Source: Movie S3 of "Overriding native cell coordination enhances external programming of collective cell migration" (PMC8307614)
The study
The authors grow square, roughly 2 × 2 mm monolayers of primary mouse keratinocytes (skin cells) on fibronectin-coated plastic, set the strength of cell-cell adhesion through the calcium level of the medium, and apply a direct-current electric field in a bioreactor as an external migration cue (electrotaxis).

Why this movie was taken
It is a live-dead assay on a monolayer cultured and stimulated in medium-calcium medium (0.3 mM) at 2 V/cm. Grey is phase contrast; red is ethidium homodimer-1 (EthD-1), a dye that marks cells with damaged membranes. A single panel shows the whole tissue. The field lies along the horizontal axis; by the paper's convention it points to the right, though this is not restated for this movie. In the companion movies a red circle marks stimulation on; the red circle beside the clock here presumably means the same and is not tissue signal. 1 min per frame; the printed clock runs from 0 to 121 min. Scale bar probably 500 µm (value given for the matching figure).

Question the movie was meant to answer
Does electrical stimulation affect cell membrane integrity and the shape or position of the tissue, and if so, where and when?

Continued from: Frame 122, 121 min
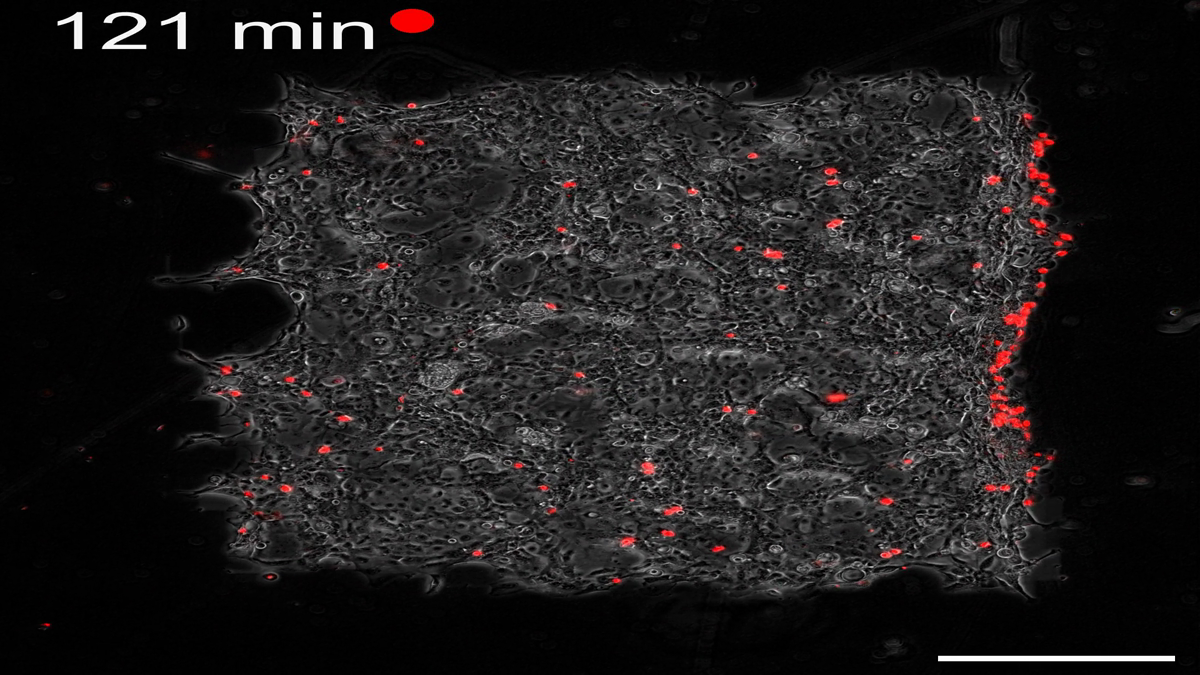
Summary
Keratinocytes crawl through their integrin grip on the matrix, while cadherin junctions, stabilised here by 0.3 mM calcium, pass force between neighbours. Before stimulation (0 to 9 min), the square sheet held its shape, with about fifty scattered EthD-1-positive cells. The field came on at 10 min. Leading-edge cells pulled in their thin lamellae from about 12-14 min, the interior began moving toward the presumed cathode from about 20 min, and whole edge cells were drawn inward from about 24 min, so the two ends converged. Over the movie, dead cells riding near the rear advanced 70-170 µm (median about 105), mid-tissue ones mostly 80-105 µm, and those near the front about 40 µm or less, one being carried backward. Persistent new EthD-1 labelling began at the front around 50 min, multiplied from 58 min, lined much of the margin by 93 min and formed dense clusters by 121 min. The rear tore into scallops around anchored strands, with only a few isolated deaths. Retraction clearly precedes membrane failure; whether it causes it remains open.

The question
The movie answers where and when clearly, but why only partly. Membrane integrity fails mainly in a narrow rim at the presumed cathode-facing edge: the 28 min frame shows retraction without clustered labelling, 61 min the first group of new labelled cells, and 93 and 121 min the developed rim. Most interior cells still exclude EthD-1. The tissue shortens by roughly an eighth along the field (about 10-20% depending on the level) as its front retracts and its rear advances. Companion movies tie the retraction to field and adhesion: unstimulated monolayers do not retract, low-calcium or E-cadherin-blocked (DECMA-1) 0.3 mM fronts advance in the field, and high-calcium fronts retract. Blebbistatin does not prevent retraction, so myosin II pulling is not required for it. These are single examples without EthD-1. There is no reversed-field test, field direction is inferred, and EthD-1 does not reveal the mode of death.

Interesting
1. The sheet shortens along the field but does not widen across it (0 versus 121 min). Cells may be thickening, packing or stacking. I am fairly sure of the shortening, but unsure where the volume goes. Confocal height maps with nuclear labels would test this.

2. One dead cell right of centre moves about 1 µm, while most mid-tissue dead cells move 80-105 µm. It may be stuck to the plate, with living cells sliding around it, or be held by a firmly attached neighbour. The difference is clear but the cause is a guess; imaging its height and matrix contacts would help.

3. Retraction and death may be separable. The caved-in central front retracts farthest (about 140-175 µm) and labels densely, the lower front retracts roughly 50-125 µm and labels sparsely, but the upper front labels well after 90-155 µm. In companion movie S9, a sheet whose adhesion was loosened by calcium chelation forms a similar EthD-1 rim at its front while that front advances. Collapse is therefore not needed for such a rim, which keeps polarity-dependent injury in play. EthD-1 imaging of E-cadherin-blocked monolayers, and field reversal, would test this.

